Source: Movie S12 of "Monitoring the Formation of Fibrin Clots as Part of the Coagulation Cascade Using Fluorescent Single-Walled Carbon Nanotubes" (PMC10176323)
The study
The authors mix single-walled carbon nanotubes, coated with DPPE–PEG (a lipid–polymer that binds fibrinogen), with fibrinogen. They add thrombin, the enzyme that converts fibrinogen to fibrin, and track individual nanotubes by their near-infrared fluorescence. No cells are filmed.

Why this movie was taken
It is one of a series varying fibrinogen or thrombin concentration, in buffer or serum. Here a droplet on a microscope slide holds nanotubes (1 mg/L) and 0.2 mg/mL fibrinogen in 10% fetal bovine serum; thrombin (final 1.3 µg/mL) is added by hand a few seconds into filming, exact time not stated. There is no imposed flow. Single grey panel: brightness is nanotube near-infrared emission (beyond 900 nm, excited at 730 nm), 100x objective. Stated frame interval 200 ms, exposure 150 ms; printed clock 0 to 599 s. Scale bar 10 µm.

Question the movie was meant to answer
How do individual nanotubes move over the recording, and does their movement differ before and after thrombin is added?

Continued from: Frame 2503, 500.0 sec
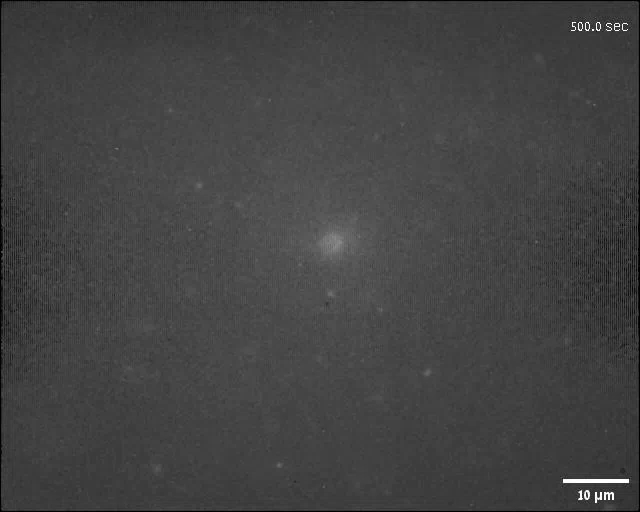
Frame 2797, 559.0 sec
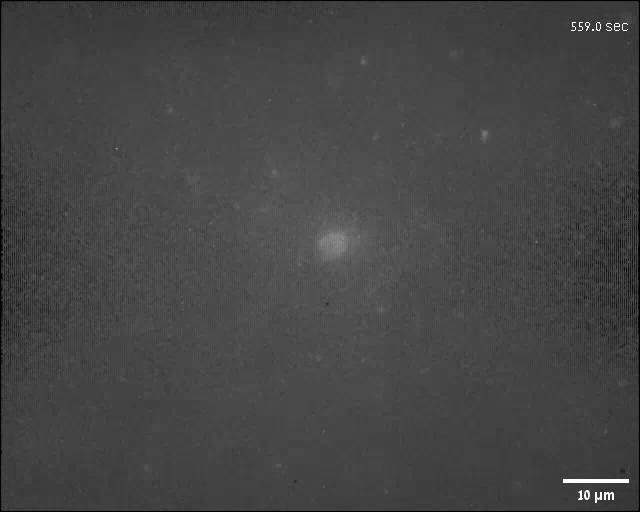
The mixed state persists about 535 s after the likely thrombin addition, with held nanotubes beside free ones and no gel trapping the whole field. The held nanotubes at upper left, at the two near-top sites, and below and right of the glow return within roughly 0.5 µm, though some dim or vanish at times. The faint one below the glow, unclear at 500 s, recurs in place from 510 s, so it had probably only faded.

Left of the central glow, the nanotube held since about 44 s is still in place near 549 s. At 558–559 s the visible spot is a blur nearly 2 µm away. This may be a second nanotube arriving while the first dims, or the first shifting on its attachment.

The lower-left nanotube, if it is the same one, lies near its 500 s position at 520 s but about 1.5 µm away by 559 s while its neighbours stay put. This supports slack in its attachment, whether to soft fibrin or loosely to glass.

Free nanotubes still turn over: a bright one at upper right at 510 s is gone by 520 s, and the brightest one at 559 s was absent 10 s earlier. Fibrin growth has probably stalled or remained local, but glass adsorption would look the same.

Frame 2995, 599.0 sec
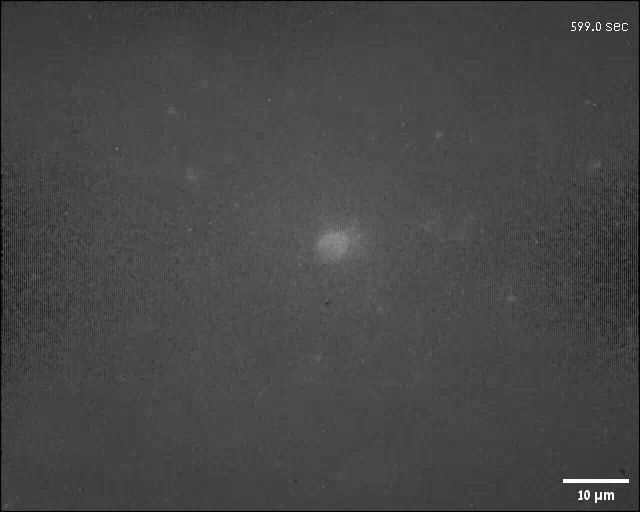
The droplet ends with held nanotubes beside free ones, about 575 s after the likely thrombin addition. Held nanotubes make up about half of those in sharp focus, so fibrin has still not gelled the whole field. Nanotubes at upper left, at the pair of sites below and right of the glow, and next to a fixed camera pixel at upper right recur within about 0.5 µm. Left of the glow, two spots about 2 µm apart are visible together at 574 and 584 s, so the displaced spot at 559 s was probably a second nanotube joining the first. Only the newer one is clear at 599 s. The near-top and lower-edge held nanotubes are unclear at 599 s, but both recurred earlier in this interval, so fading is likelier than release.

The bright free nanotube at 559 s probably shifts about 3.5 µm by 566 s and is gone by 572 s. Three sharp ones at 599 s, right of the glow, have no counterpart at those places 7 s earlier.

Movement therefore differs after thrombin in the held population, while the free ones show no clear slowing. Patchy fibrin, limited by low fibrinogen or serum inhibition, would explain it, but adsorption to glass could too; a thrombin-free control could separate them.

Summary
The nanotubes act as probes for unlabelled fibrin. In other work, thrombin clips fibrinogen into monomers that assemble into protofibrils, then a branched gel. Free nanotubes diffuse, while bound or caged ones stay near one place. From 0 to 22 s the nanotubes moved freely and none was held. At 23 s streaks revealed rapid flow and emission halved, probably marking thrombin addition. Nanotubes diffused again by 25–29 s, with steps like the baseline until 41 s, while emission partly recovered by 43 s. Three nanotubes then became held at 43–48 s, about eleven sites were occupied by 75 s and about fifteen by 150 s; later growth was slight. From about 160 s held nanotubes made up about half or more of those in sharp focus, as free ones became fewer, yet some free ones persisted to 599 s. No field-wide gel is evident. Sparse fibrin, limited by low fibrinogen or serum inhibition of thrombin, could explain this, but so could adsorption to glass.

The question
The movie answers largely. Before the probable addition at 23 s all nanotubes moved freely, stepping about 2 µm in a second. Afterwards a subset became confined, mostly jiggling by 0.1–0.5 µm while slowly creeping by up to about 2 µm. The upper-left nanotube shows this best, lying within about 0.5 µm of the same place at 274 and 599 s, while the brightest nanotube low in the field at 274 s has no counterpart there at 599 s. Nanotubes that stayed free still stepped about 2 µm in a second, so they show no clear slowing, although a modest one could be missed. Movement therefore splits into two populations. Fibrin is not proven as the cause: the addition time is inferred, and the drop in free nanotubes also occurs in other movies of the series where none becomes held.

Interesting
First, restraint appears in a burst 20–50 s after the likely addition, then nearly stalls, with free nanotubes remaining between held ones. Of four other movies of the series examined, three show no lasting held nanotube in ten minutes; in the fourth, free nanotubes almost vanish within about 40 s of the addition. Adsorption to the slide is therefore not inevitable, but conditions differ and the emission recovery just before 43 s could have brought fixed nanotubes into focus. I am fairly sure of the coexistence, not its cause. Depth scans with labelled fibrinogen, thrombin-free and thrombin-inhibitor controls, and passivated glass would help.

Second, held nanotubes creep together, leftward until about 100 s, then rightward until about 350 s, but by unequal amounts, and most sharpen while the first-held one blurs. Stage drift alone would move all alike, so a soft, deforming network is a reasonable guess. A few are looser than their neighbours: one below and right of the glow wanders over about 1 µm and one at lower left hops 1–1.5 µm. I am moderately sure; three-dimensional tracking with fixed beads on the glass could test it.

Third, emission halves at 23 s, recovers by about a quarter from its lowest level by 43 s, and never regains the baseline; the central glow becomes compact and brighter after about 450 s. Dilution, droplet shape, focus or evaporation could alter protein concentration as well as the light path. The changes are clear, their causes uncertain. A buffer-only addition, a sealed chamber and a concentration tracer could test this.

